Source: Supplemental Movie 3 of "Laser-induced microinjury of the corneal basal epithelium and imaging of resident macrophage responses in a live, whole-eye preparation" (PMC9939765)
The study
The authors inject a lipophilic membrane dye into the anterior chamber of enucleated mouse eyes, use high confocal laser power to damage a small patch of corneal basal epithelium, and image the whole eye live, ex vivo, at room temperature.

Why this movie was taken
It follows resident immune cells around such a patch in a Cx3cr1+/GFP mouse. Green is Cx3cr1:GFP, mainly resident corneal stromal macrophages; occasional cells with long, slender processes are considered dendritic cells. Red is FM4-64, which labels cell membranes, including basal epithelial cells; the paper also points out anterior stromal nerve fibres in what appears to be the same field. Single panel, after a title card. The dashed box marks the microdamaged region; the blue arrow was added by the authors. Confocal z-stacks (steps 1.0-1.5 µm), 60x; how they were projected for the movie is not stated. The printed clock reads 02:09:46 at the end, apparently h:min:s; the frame interval is not stated. Scale bar 30 µm.

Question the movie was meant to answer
Do GFP+ cells change shape or position after nearby epithelial damage, and if so which cells, when and in what direction?

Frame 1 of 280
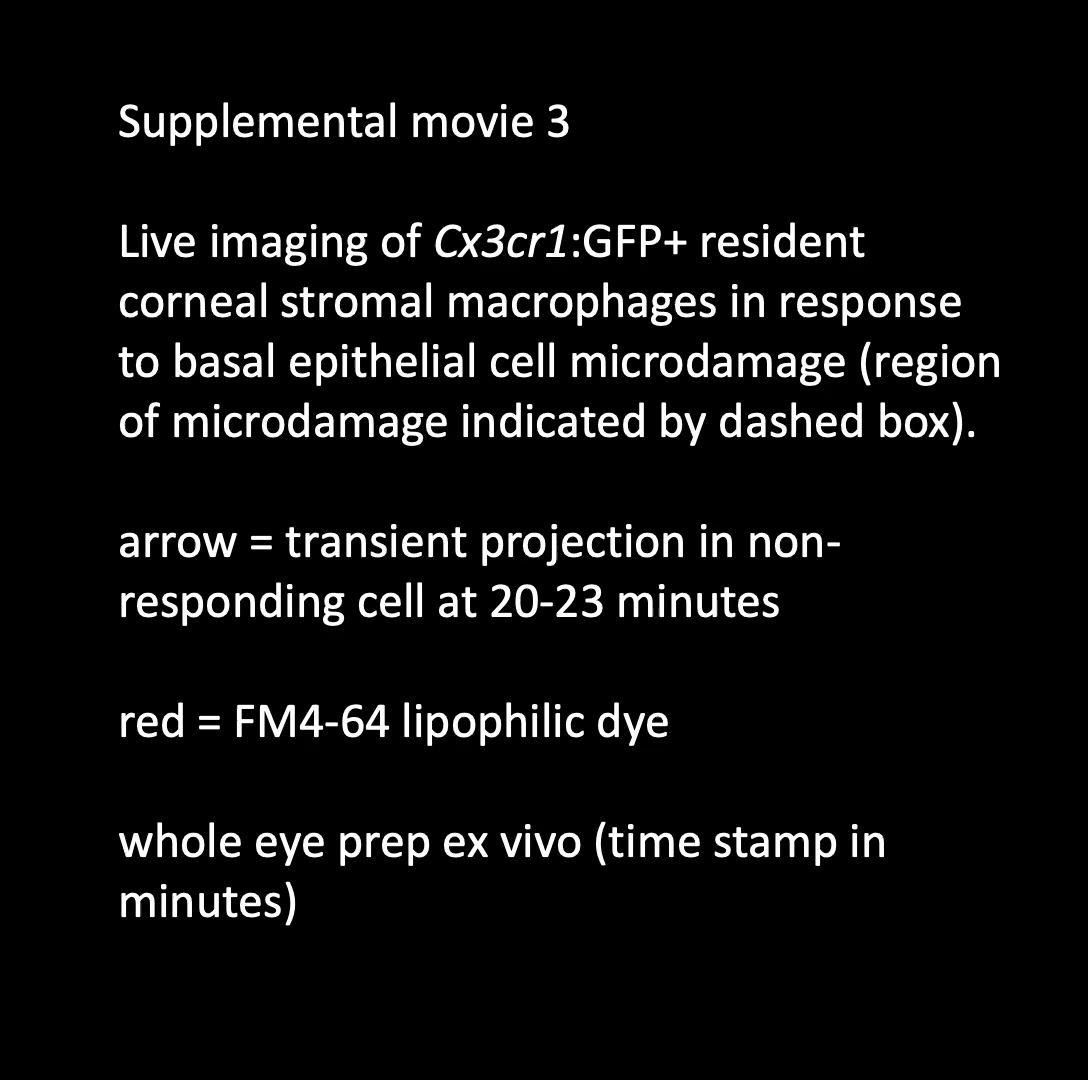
The system is the front of the mouse cornea, where a stratified epithelium rests through its basal cells on a collagen-rich stroma threaded with sensory nerve fibres and populated by resident macrophages. Those macrophages express the fractalkine receptor CX3CR1, so GFP from that locus outlines their bodies and processes; rare cells with long, slender processes may be dendritic cells. FM4-64 inserts into membranes, showing basal cell outlines and probably nerve fibres. In other tissues, resident macrophages sample their surroundings with processes, and damaged cells release ATP and other danger signals that can draw those processes, or whole cells, toward an injury. Here the laser damages only a small patch of basal epithelium, testing whether such a signal reaches macrophages in the stroma below. Because the eye is enucleated, no leukocytes can arrive from circulating blood, so any response should come from cells already in the tissue, though room temperature may slow it.

The tissue's state cannot be judged yet, because this frame is only the title card. The authors already call one cell "non-responding" despite a transient projection at 20-23 minutes, so brief protrusion alone should not count as a response; sustained, wound-directed extension or displacement would be stronger evidence.

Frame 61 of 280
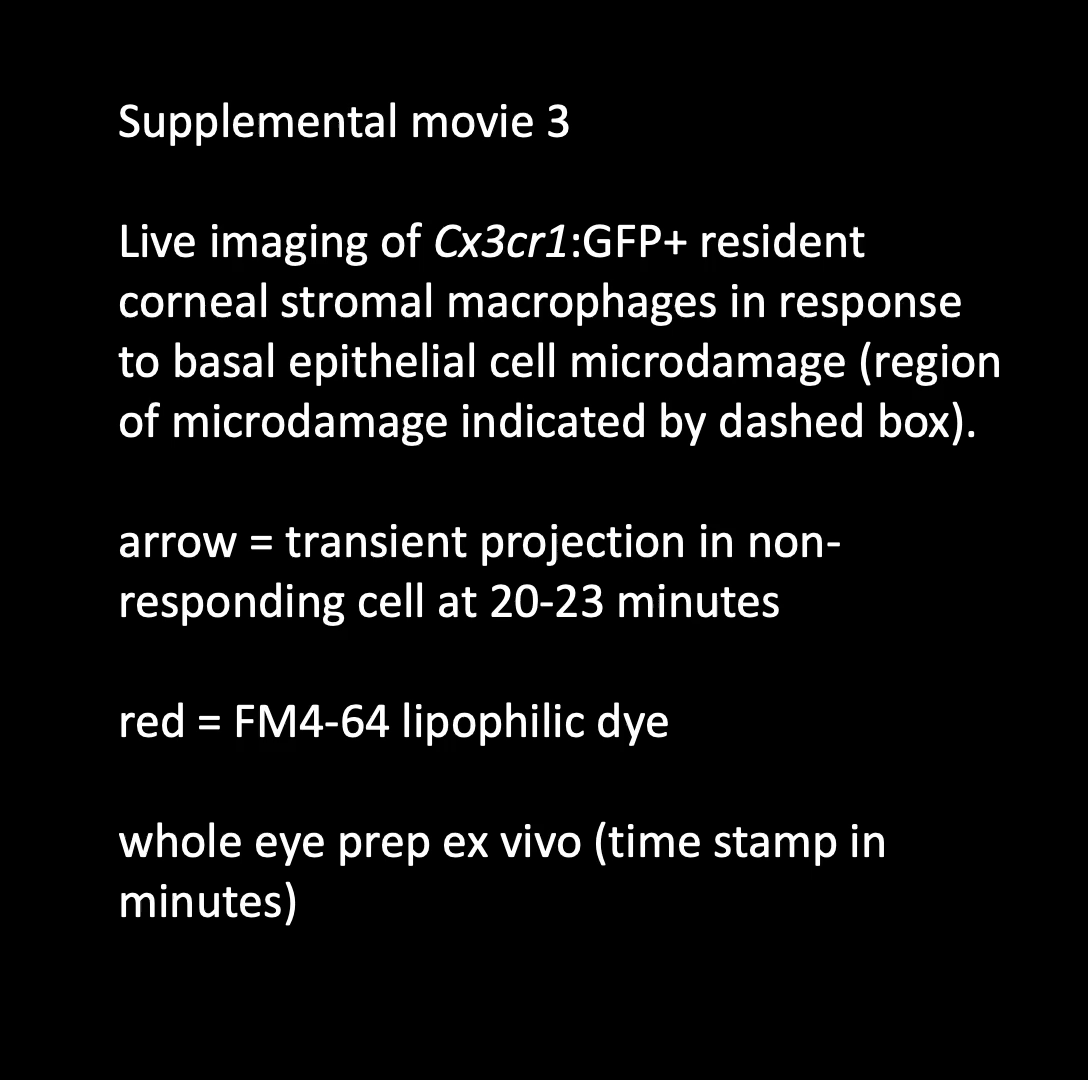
The macrophages and the damaged epithelium have still not been shown: the title card persists unchanged, so this stretch says nothing about whether the cells are resting or already reacting. It also cannot be counted as time after injury, because no clock is running; any delay before a response has to be read from the printed clock once the tissue appears.

One thing to settle then is whether the macrophages are first seen before or after the laser exposure. If imaging began only after damage, the first shapes may not be a true resting baseline, since in other tissues, such as brain, resident macrophage processes can begin moving toward a laser lesion within minutes.

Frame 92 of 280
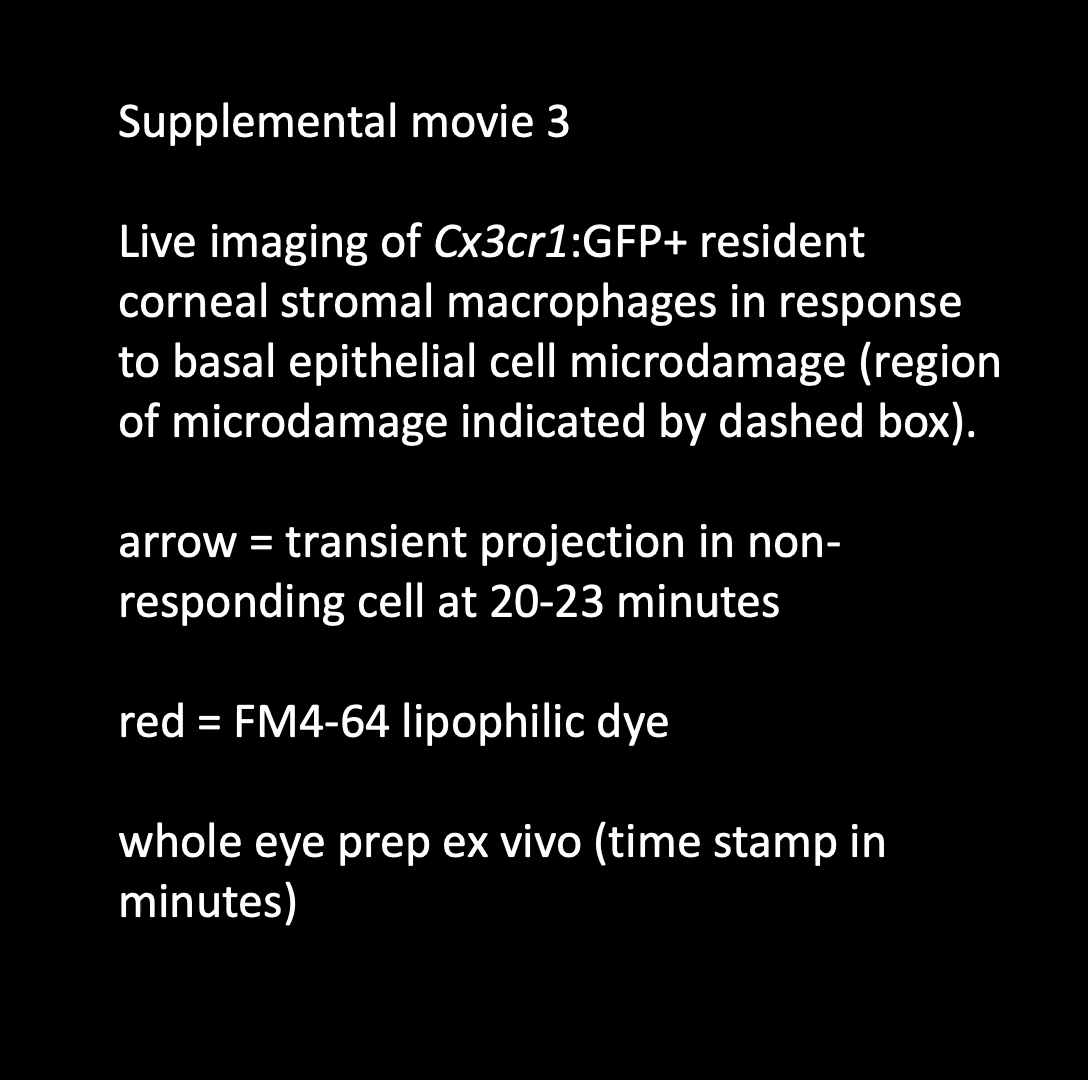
The macrophages and the injured epithelium are still unseen at frame 92, because the title card has not changed, so nothing can yet be said about whether the stromal cells rest, probe or move.

When the tissue appears, distance from the damaged patch will be worth reading alongside direction. A danger signal released by dying basal cells would have to cross or bypass the basement membrane, then spread through the stroma while being diluted and, in the case of ATP, broken down by enzymes on cell surfaces. If such a signal drives the response, the nearest macrophages should probably react first and point toward the patch, while distant ones stay as they were. Extensions scattered in all directions, at any distance, would fit ordinary surveillance better, and a shift shared by macrophages and FM4-64-labelled structures would mean the whole eye had drifted.

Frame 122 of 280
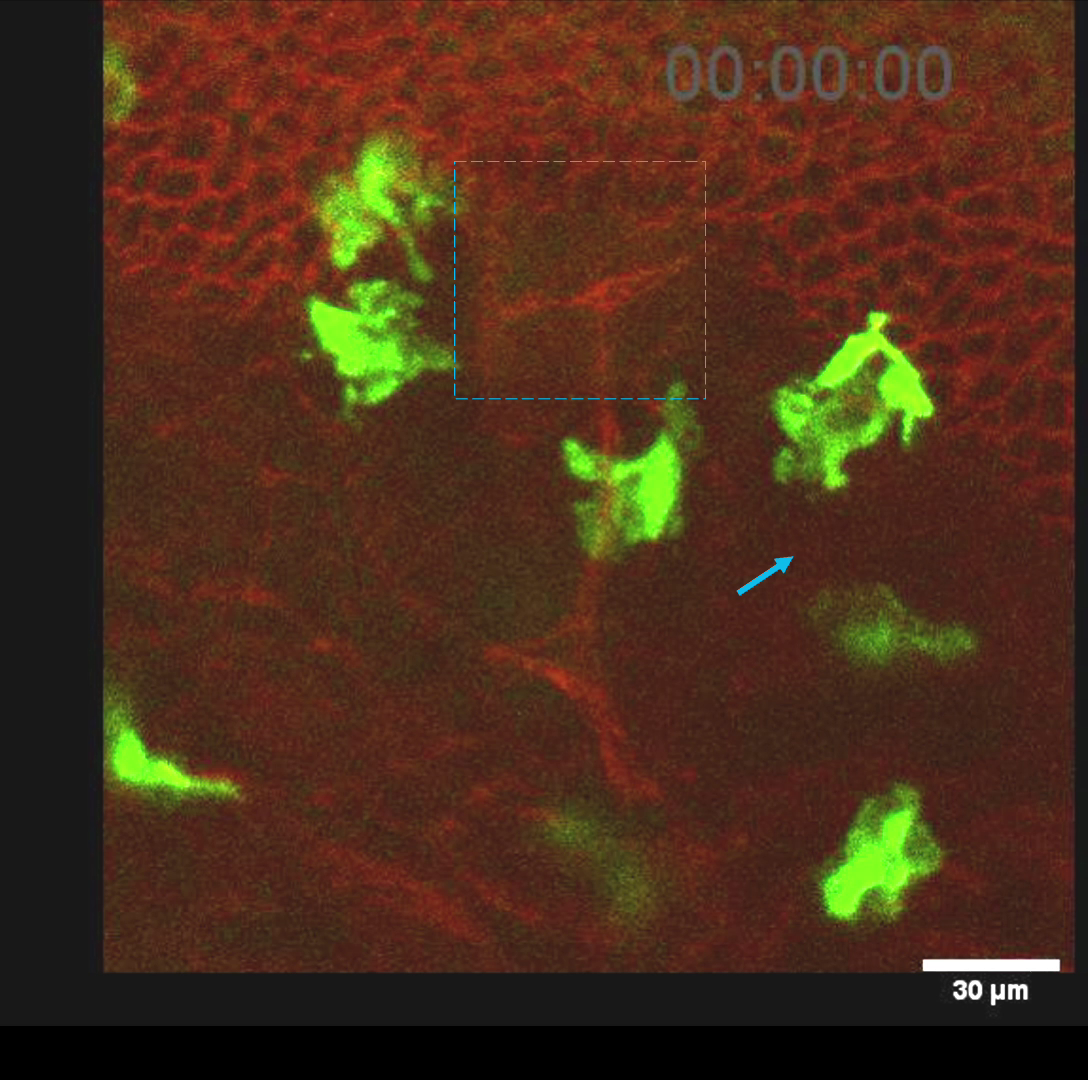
The GFP+ cells appear at clock zero as a sparse network, mostly broad, lobed macrophages roughly 30-40 µm long. Four flank the damaged patch: two on its left, within a few micrometres of the edge, one just below, and one to the right, its front about 15 µm away. A brighter, arched cell overlaps the right-hand macrophage. A companion recording of this field, focused on that cell, shows a separate dendritic cell whose thin arms already reach the patch corner and the macrophage below. Other cells lie farther off, the dimmer ones probably deeper. FM4-64 outlines basal cells in one part of the field and stroma in the rest, probably because the curved cornea crosses the imaging plane obliquely.

Basal outlines are blurred or missing inside the box but clear on both sides, suggesting that the laser had already disrupted or bleached these membranes. Clock zero is therefore probably after injury rather than rest, and processes already at the box edge, from the lower and lower left cells, cannot be counted as responses. A branched, FM4-64-labelled fibre, probably a stromal nerve, runs from the box past the lower macrophage, which overlaps it; contact in depth is unproven. The arrowed projection is not yet present.

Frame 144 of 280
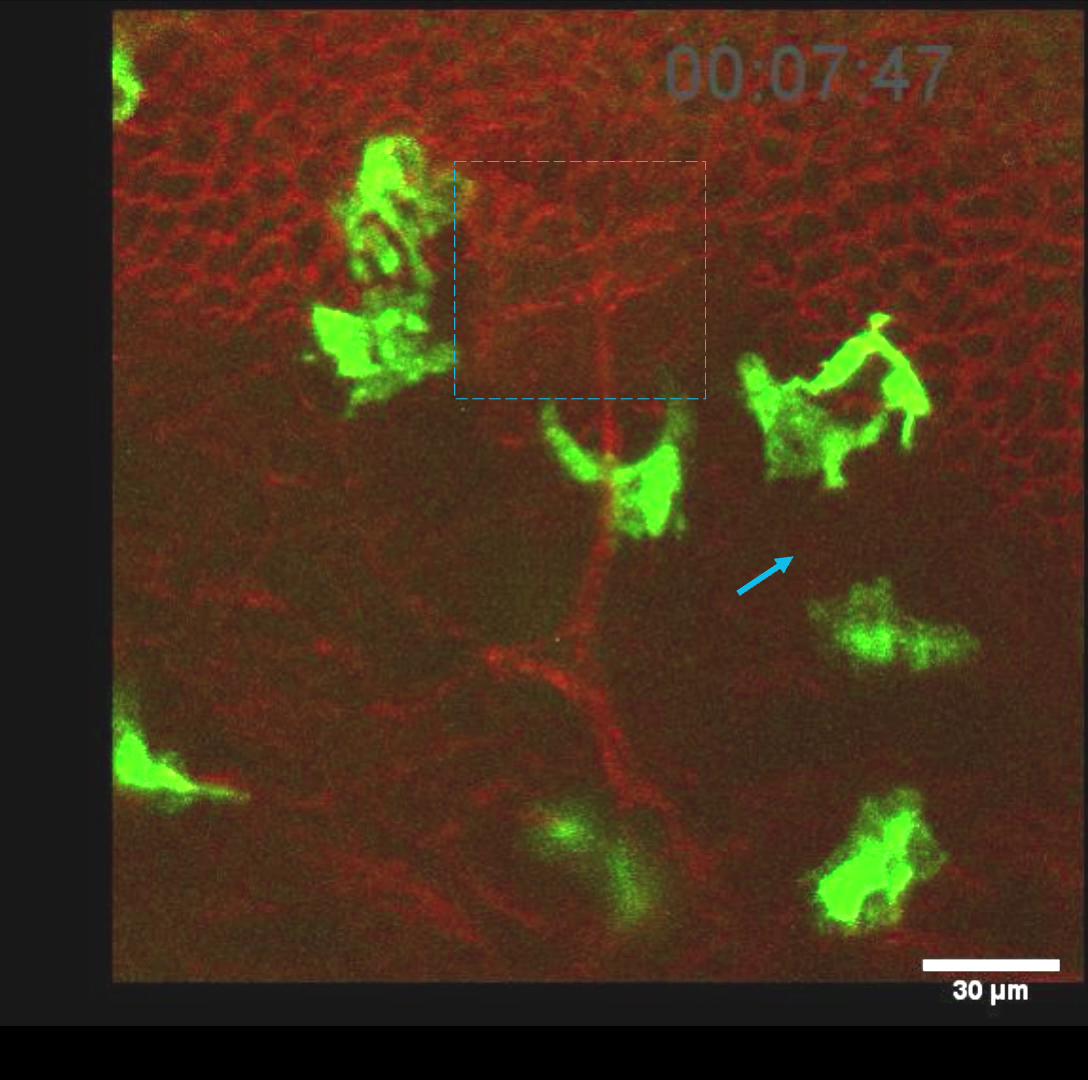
The macrophages nearest the injury are reshaping toward it within 8 minutes. The cell just below the patch lengthens its left process by roughly 9 µm to just across the damaged edge, at about 1 µm/min, while withdrawing a lobe on its far side. The right-hand macrophage pushes a new, blunt process some 8-10 µm toward the patch while its short rear foot stays put; the overlapping dendritic cell's arch does not move. The upper left cell loses outer lobes and gains a few micrometres at the patch edge. These changes occur relative to the nerve and to still neighbours, so they are not drift.

Protrusion facing the damage with withdrawal behind suggests polarization, probably actin-driven, along a gradient of released signals such as ATP, though no signal is visualized. Among distant cells, the arrowed one briefly shows a small bright spot beside its wound-facing margin at 2.6 minutes, gone by 5.2 minutes, which fits a flickering probe; the lasting arrowed projection has not appeared. The brightening of the dim cells is probably a focus shift. FM4-64 outlines emerge inside the patch more than beside it, so focus alone may not explain them, but they are not evidence of repair.

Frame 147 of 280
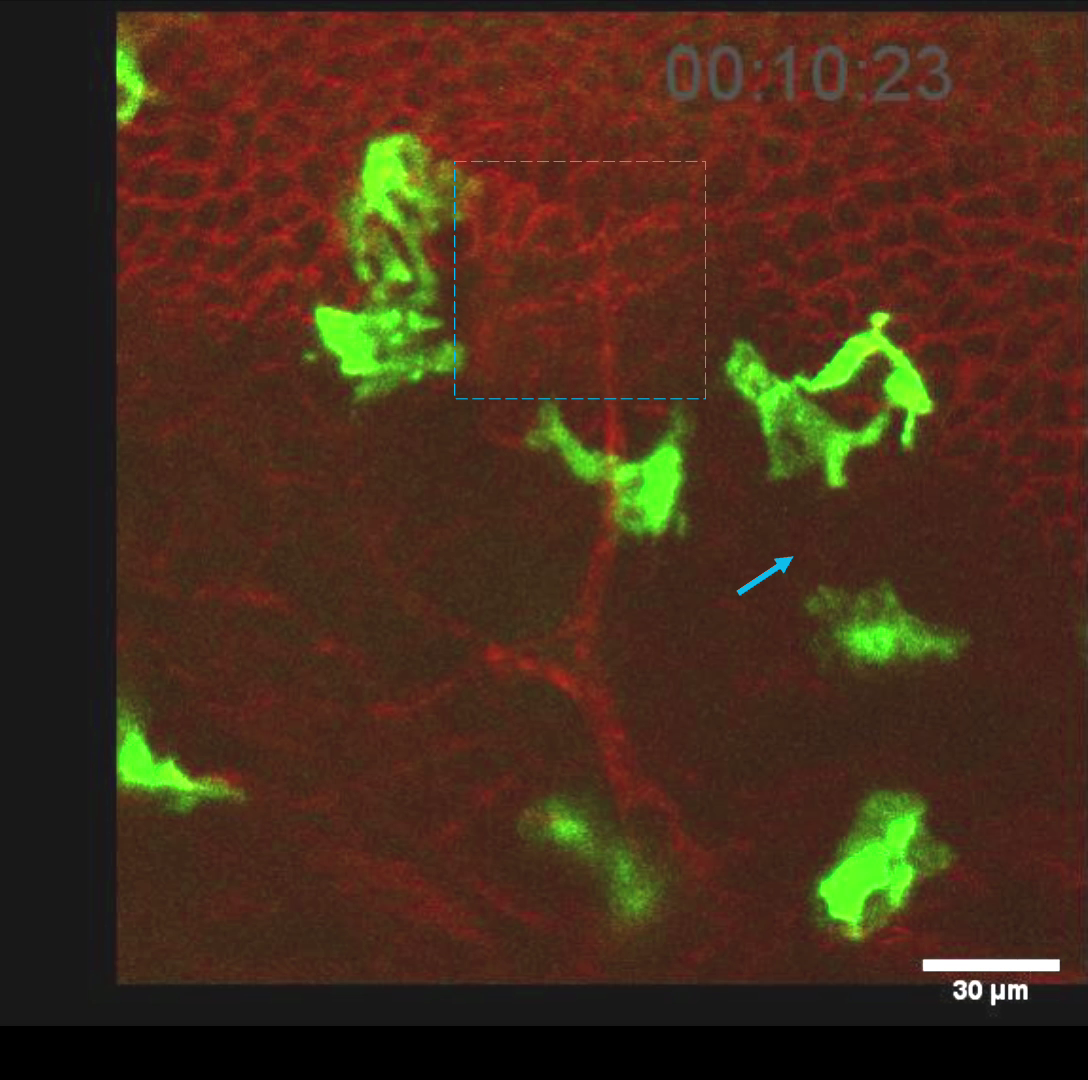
The macrophage to the right of the injury keeps advancing toward it: in about two and a half minutes its blunt process gains roughly 3-4 µm, or 1.1-1.5 µm/min, while its rear foot stays put. This is directed protrusion, probably driven by actin assembly at the tip, and its persistence makes random probing less likely. The dendritic cell overlapping it keeps its arch unchanged, so the response belongs to the broader cell.

The cell below the patch behaves differently. Its left process stops lengthening and forks, one tip remaining at the damaged edge and a new one pointing sideways, while its right process looks thinner and shorter, though focus may contribute. It may be exploring locally where the guidance cue is shallow or obstructed, but the cue is not visualized. The upper left cell withdraws more of its outer margin and barely gains at the patch edge.

Distant cells make small, undirected changes, consistent with surveillance. Outlines sharpening inside the patch look irregular, and still do not establish repair. The arrowed projection remains absent.

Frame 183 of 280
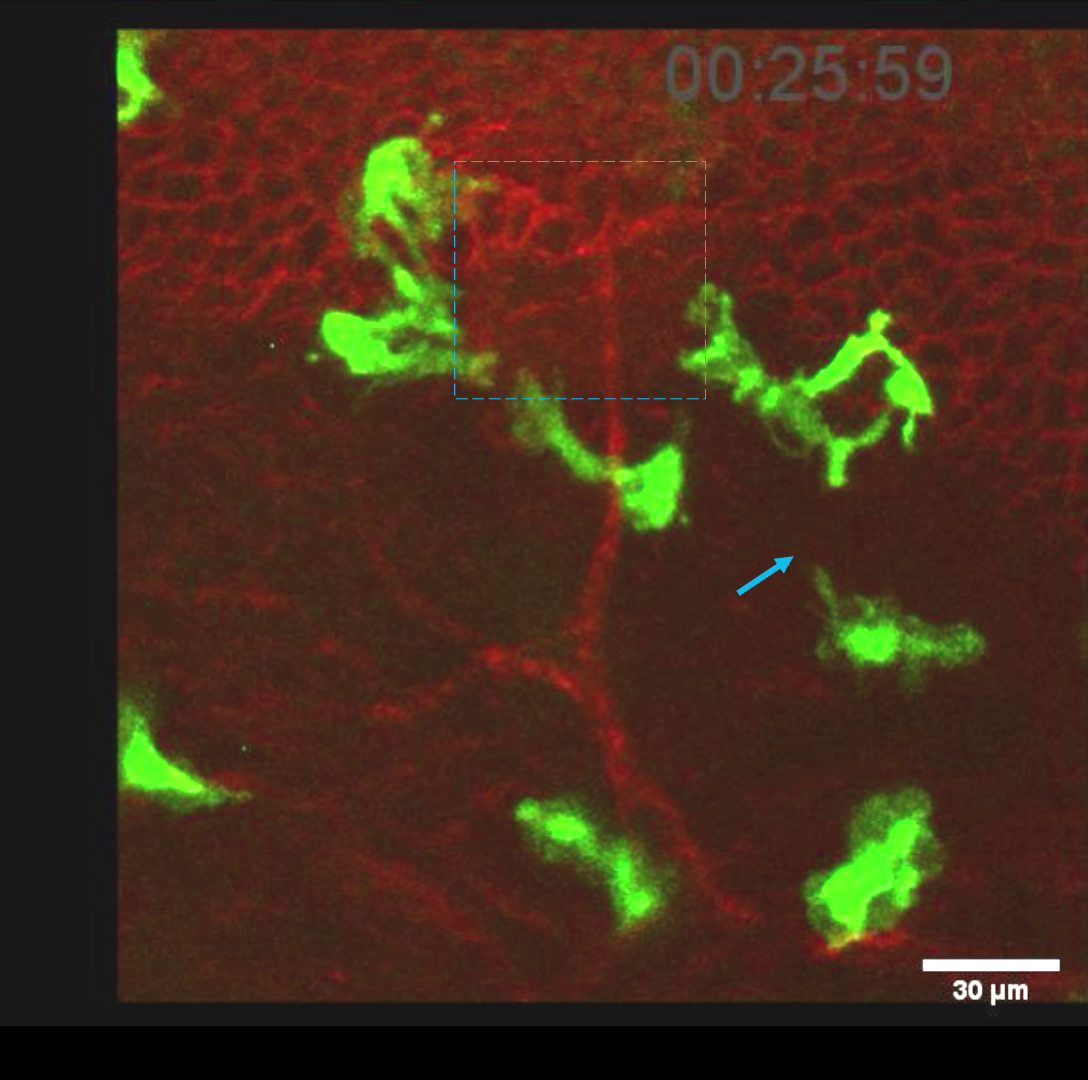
The macrophages closest to the injury now converge on it from three sides, sending processes past the edge of the damaged region. The right-hand macrophage's leading process gains roughly 10-14 µm in about 15.6 minutes, slower than its earlier burst, and splits into two lobes as it enters. The sheet behind it narrows while its rear foot stays put, so the cell is stretching and emptying forward. The cell below loses its sideways branch and sends a single process several micrometres inward as its right process fades; the fork was therefore temporary exploration. On the left, the lower cell extends about 7 µm inward, with thinner strands from the upper cell beside it. From 13 minutes a small GFP spot also appears inside the far upper corner of the patch, perhaps a process of a dim cell above it. This agreement in direction favours a persistent local cue, though none is visualized.

The arrowed cell behaves differently: its projection emerges by about 15:35, is longest near 20:47, about 26 µm from the body centre, then thins and shortens to about 20 µm while the opposite side extends. That fits transient probing. Rounded FM4-64 outlines strengthen inside the patch while those beside it do not, so dye entry or swelling of damaged cells is more likely than focus alone; neither demonstrates repair.

